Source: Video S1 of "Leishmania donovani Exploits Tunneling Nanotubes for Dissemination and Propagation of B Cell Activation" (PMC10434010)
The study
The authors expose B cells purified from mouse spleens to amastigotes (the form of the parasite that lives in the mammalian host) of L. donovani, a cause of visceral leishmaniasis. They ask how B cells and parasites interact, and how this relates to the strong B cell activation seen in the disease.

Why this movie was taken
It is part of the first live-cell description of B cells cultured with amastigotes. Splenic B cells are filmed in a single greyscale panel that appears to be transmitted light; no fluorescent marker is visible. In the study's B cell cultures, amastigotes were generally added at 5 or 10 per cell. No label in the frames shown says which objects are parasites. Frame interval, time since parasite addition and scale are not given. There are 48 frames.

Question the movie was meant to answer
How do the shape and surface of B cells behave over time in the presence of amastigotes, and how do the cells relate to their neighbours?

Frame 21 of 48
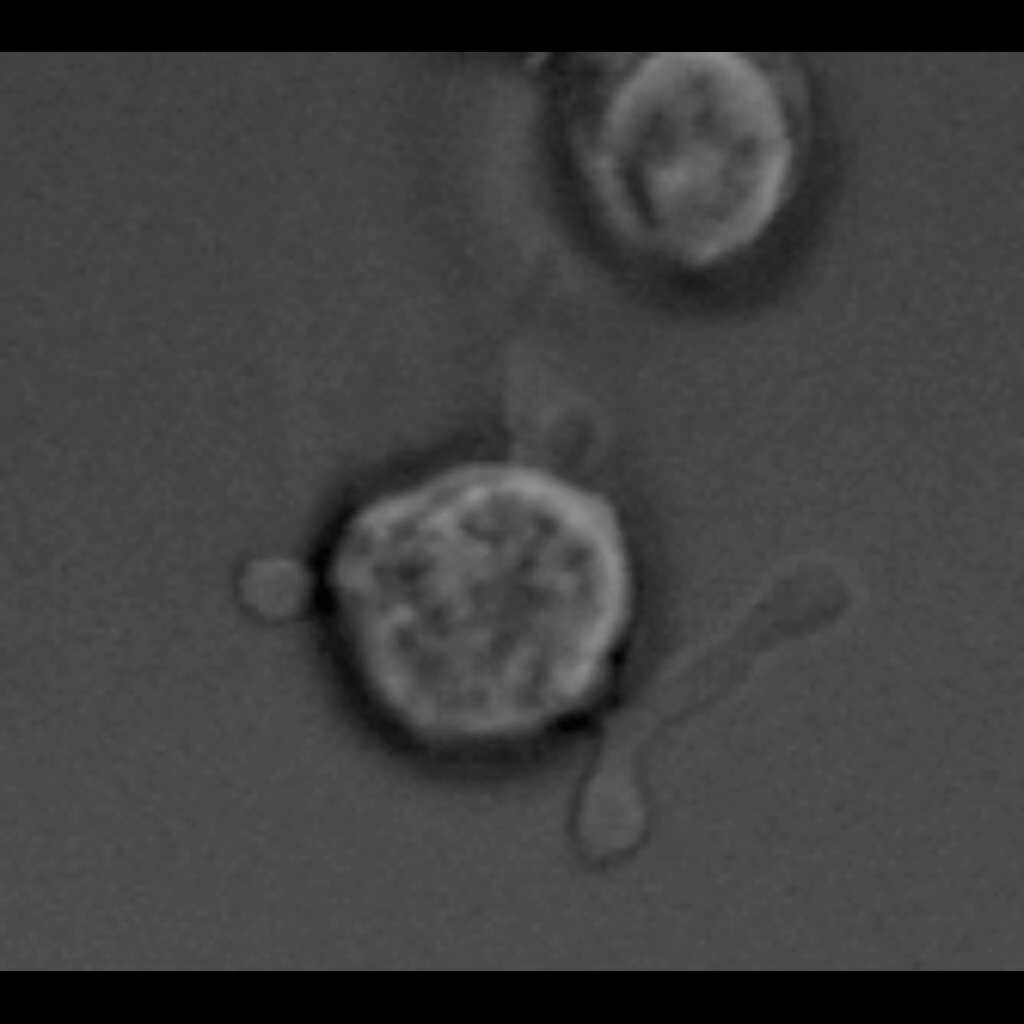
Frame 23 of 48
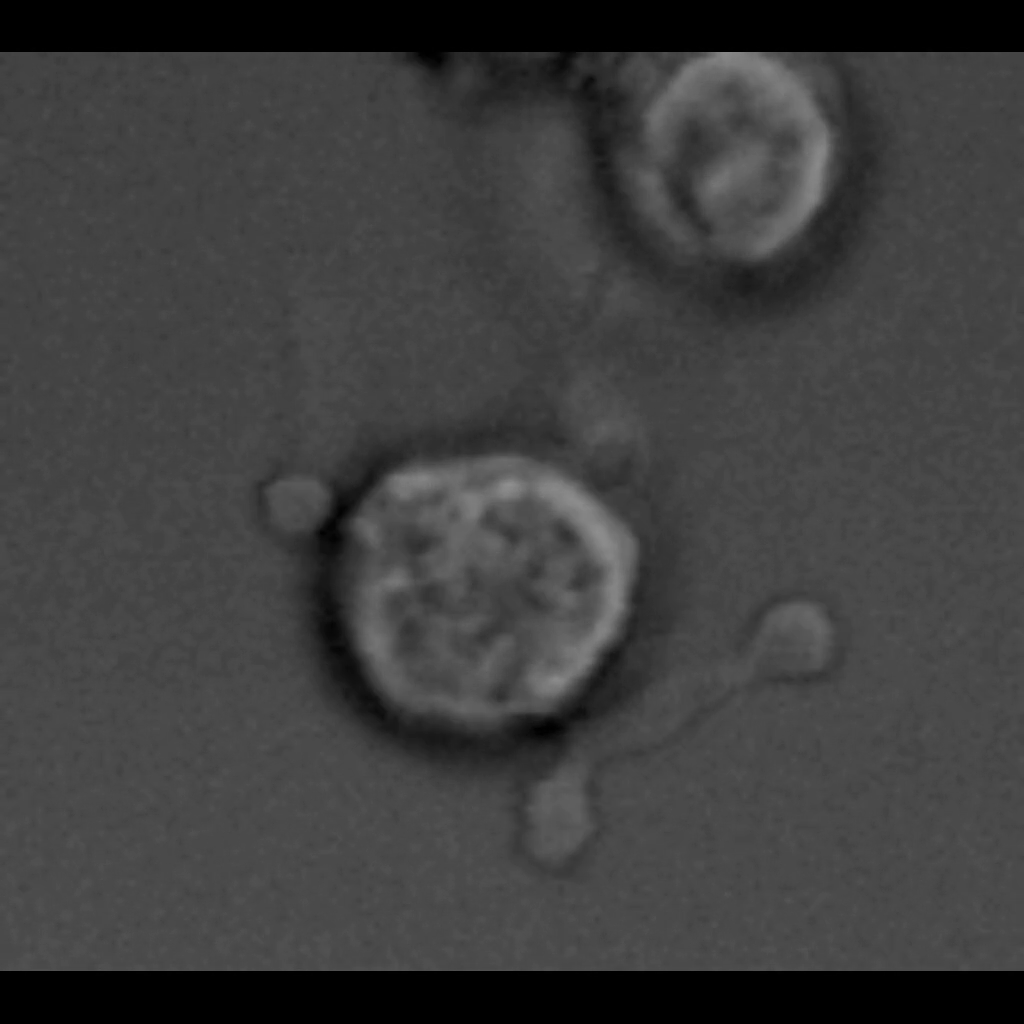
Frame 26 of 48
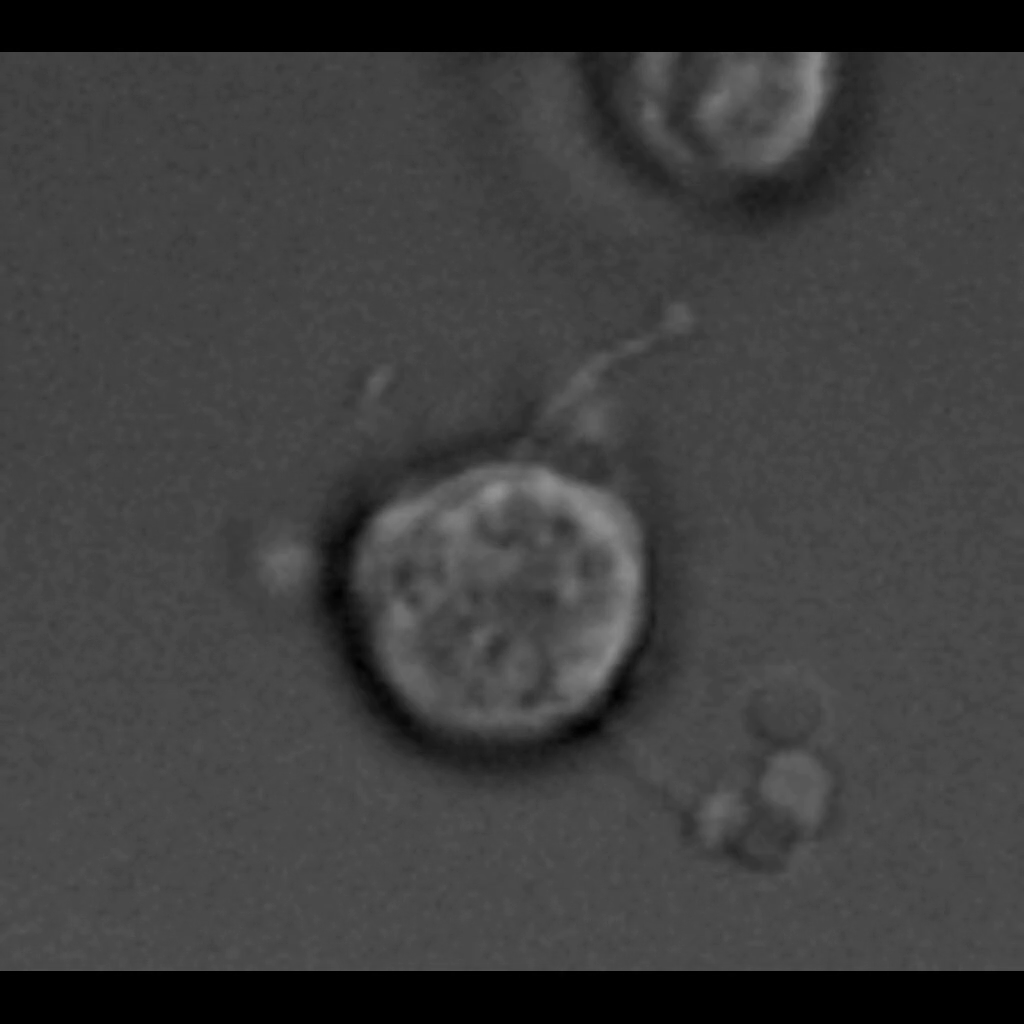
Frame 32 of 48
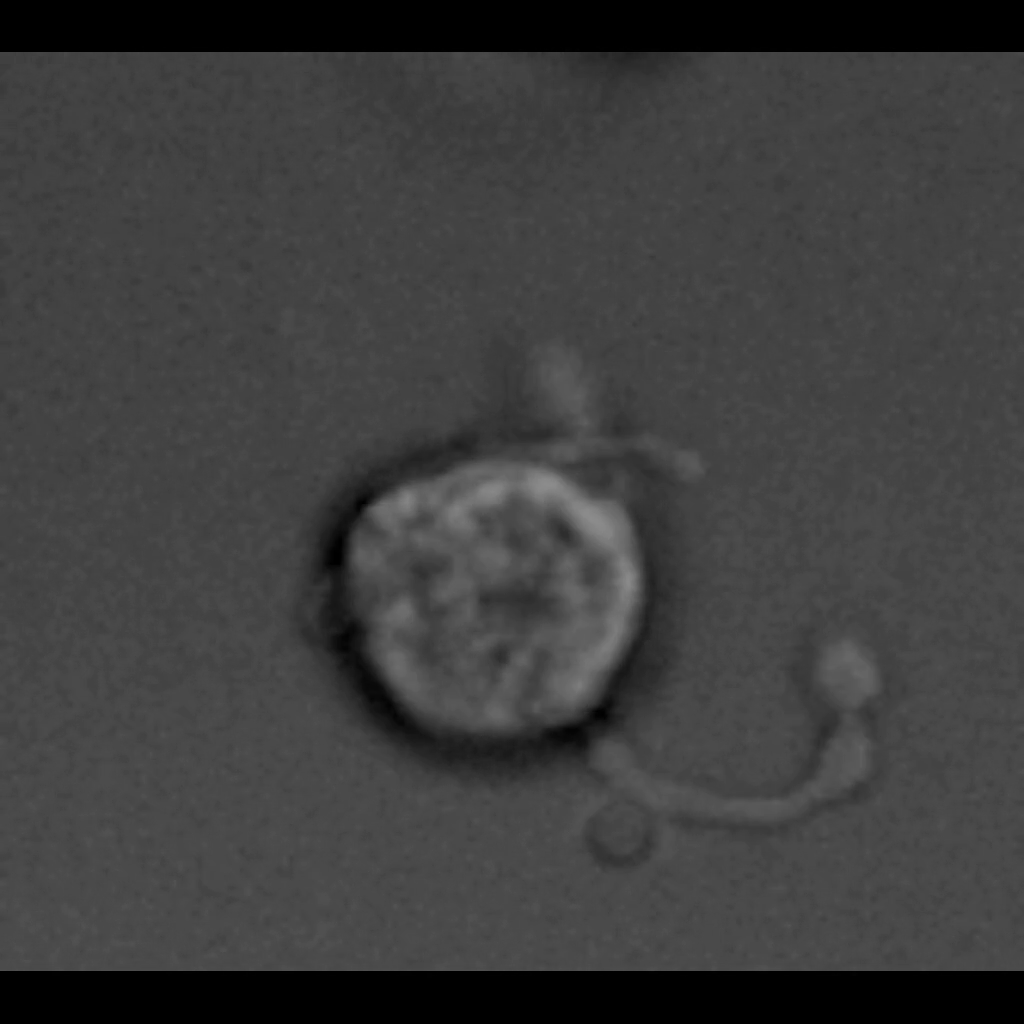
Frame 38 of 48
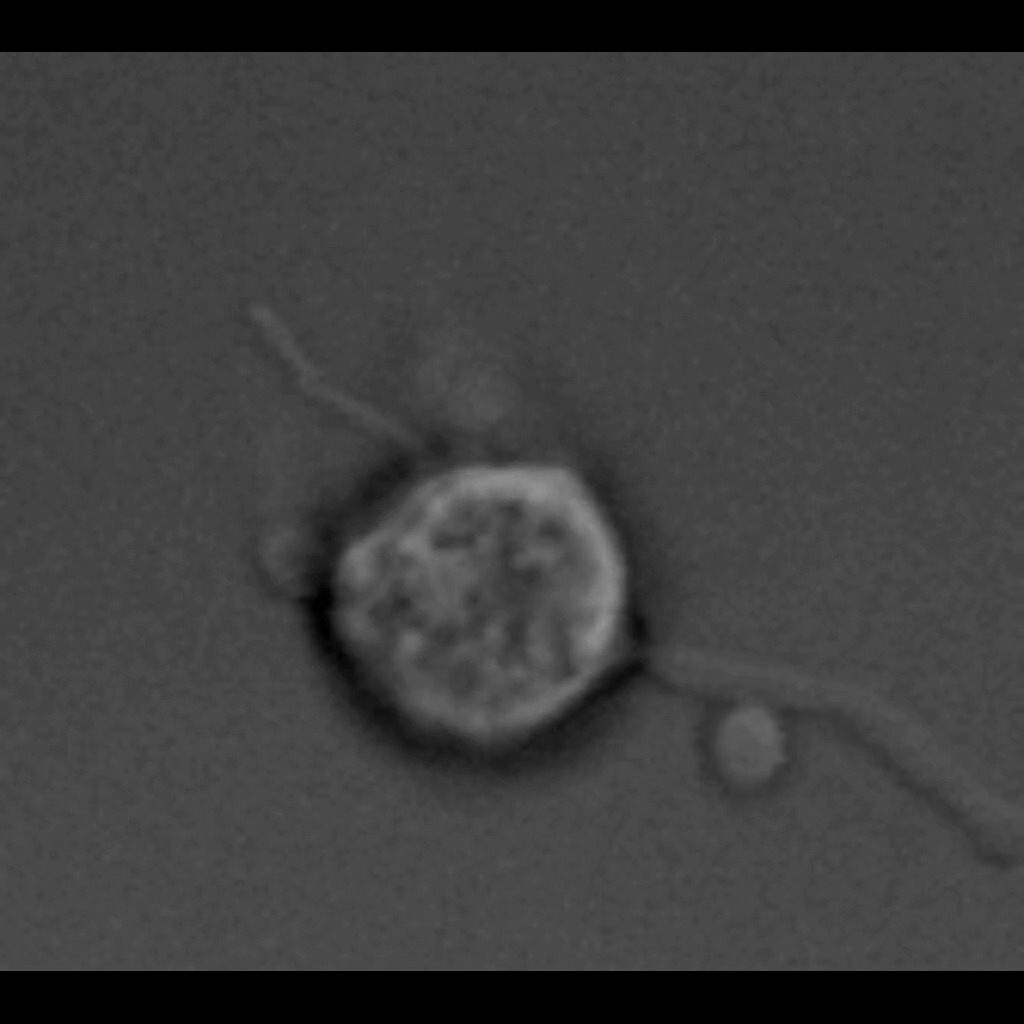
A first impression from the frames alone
Beads disappear from the root outward while the thin stalk refills. Seen: in frames 23-27 the shaft next to the cell is a thin, faint stalk and most of the visible volume sits in distal bulbs. By frames 32-33 the shaft near the root is thick and smooth, while a swelling and a terminal bulb remain near the tip. Distal beads are still there in 34-35, and by 39 the tip is only slightly swollen. Inference: recovery may run as a front from the cell body outward, as expected if cytoplasm or actin re-enters from the root. A fall in tension along the whole tube would not obviously give this order. The distal beads may never have gone between 30 and 35, so this could be one cycle completing slowly rather than the two cycles I described in the summary. Established: soft membrane tubes pearl when tension exceeds what bending stiffness and internal support can resist. Directional recovery of a free B cell protrusion is not explained by the background.

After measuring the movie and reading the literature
Beaded B cell arm smooths, outermost bulb last
In one recovery of one arm of one mouse B cell, a string of beads became a smooth tube again and the beads nearest the tip lasted longest, but the movie cannot show whether material flowed in from the cell body or simply drained out of the beads.

The cause of this recovery cannot be tested here: the movie has no marker for actin, membrane or cytosol, no third dimension and no perturbation. What can be tested is geometry, in one recovery of one arm of one B cell.

Between frames 25 and 28 the arm is a chain of round beads; by 39 it is a smooth tube. No frames are repeated. The change is clear in straightened images.

Is the order root to tip? One of its two steps is resolved. In 30-31 narrow necks separate the beads; between 31 and 32 the neck before the penultimate bead opens from about 4 to 17 px. That bead then shrinks from 55 px at frame 30 to 35 at frame 35 and is absent at 36. The terminal bulb stays 53-69 px wide behind a very narrow neck until 35 and is absent at 39. In 36-38 the tip is at or beyond the image edge, so the last two beads could have gone almost together. Two distal beads are visible throughout 30-35, so this is one slow recovery.

Two points go against the description. The shaft in 23-24 is wide and defocused, not thin; the real thin stalk in 25-28 is largely the common trunk between cell and fork. By 32 the fork is again close to the cell, and the smooth tube is mostly the part beyond it, so a stalk did not simply refill in place. And recovery is uneven: a swelling appears in mid-tube at 34 and goes at 35, a swelling stays at the root, and the terminal neck narrows.

Inflow or drainage? The shaft's estimated volume rises by about 78 kpx3 from frame 30 to 34, while the penultimate bead loses about 41. The total rises from 251 to 400 by frame 33 and then falls to 329, but was already 385 at frame 28. Focus and tilt could give such scatter. Draining beads fit slightly better, in my judgement, because a large bulb behind the narrowest neck should empty last; inflow from the cell is not excluded.

None of the five other movies shows a comparable arm in the frames sampled. The paper mentions long protrusions in Video S1 and measures number, length and thickness of connections, not beading. I opened Figure 2 but not Figures 1 and 3-6. Beaded nanotubes, pearled axons and beaded apoptotic protrusions are in print; the nearest, a T cell protrusion turning beaded, runs in the opposite direction. What is left as new is one ordered return to a tube, cause unknown.

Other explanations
1. Cytoplasm or F-actin entering from the root (first reader). For: proximal neck opens first; tube lengthens from about 345 to 420-460 px (hand centre lines, f31 to f33); shaft gain exceeds penultimate loss; total rises f30 to f33. Against: total falls again at f34 and f28 is already 385; swelling reappears mid-tube at f34; root keeps its own swelling; terminal neck narrows rather than opens. Probability 0.22. 

2. Uniform fall in tension or regained stiffness along the whole arm, the large end bulb simply slowest. For: the penultimate bead shrinks while the tube is forming. Against: the terminal bulb does not shrink detectably before f34. Probability 0.18. 

3. Tilt, focus and folding explain the entire sequence. For: beads change contrast sign, the chain folds in 26-29, f29 lacks a visible terminal bead, tip leaves view at 36-38. Against: round necked beads then a tube in frames of similar contrast (30, 32-35). Probability 0.08. 

4. The distal round bodies are attached unlabelled amastigotes. Against: continuous with the tube, the penultimate one merges into it; the side bead grows from the fork from f13. Probability 0.03. 

5. Apoptotic beaded protrusion. Against: necks reopen and no bead is shed in view. Viability was not measured. Probability 0.04.

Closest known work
Nearest opened: PMC4490561: beads-on-a-string protrusions of apoptotic monocytes; a smooth T cell apoptopodium became beaded within 10 min. Same: leukocyte arm changing between smooth and beaded. Differs: apoptosis, beads shed, opposite direction of change. 
PMC7018976 (opened): theory of beaded membrane nanotubes, citing tension-driven pearling and pearl shapes seen on nanotubes. Differs: simulation, actin left out, no recovery order. 
PMC11706780 (opened): unmyelinated axons are pearled, and osmotic, cholesterol and myosin II treatments alter it. Differs: neurons, nanometre scale, no root-to-tip recovery in passages read. 
Left as new: only the ordered return of one beaded B cell arm to a tube. 
PMC6334941 and PMC7869423 were seen in search only, not opened. From memory only: classic pearling work on latrunculin-treated cell tentacles; a title search did not find it, so it is a lead, not a test.

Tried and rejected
Halo-extent width: dominated by halos and the side bead, discarded. Volume budget as proof of either inflow or drainage: scatter of about 40%, focus dependent, and internally unbalanced (segment +78, penultimate -41 kpx3), so suggestive only. Relief widths for f36-40: not compared with earlier widths. Second cycle within the movie: f46 shows slight undulation, smooth in 45, wide and defocused in 47, too slight to count. 'Two cycles' not supported: two distal beads are seen in each of f30-35. Hand centre lines were placed once, without a repeat. Physical scale is not given, so sizes stay in pixels.

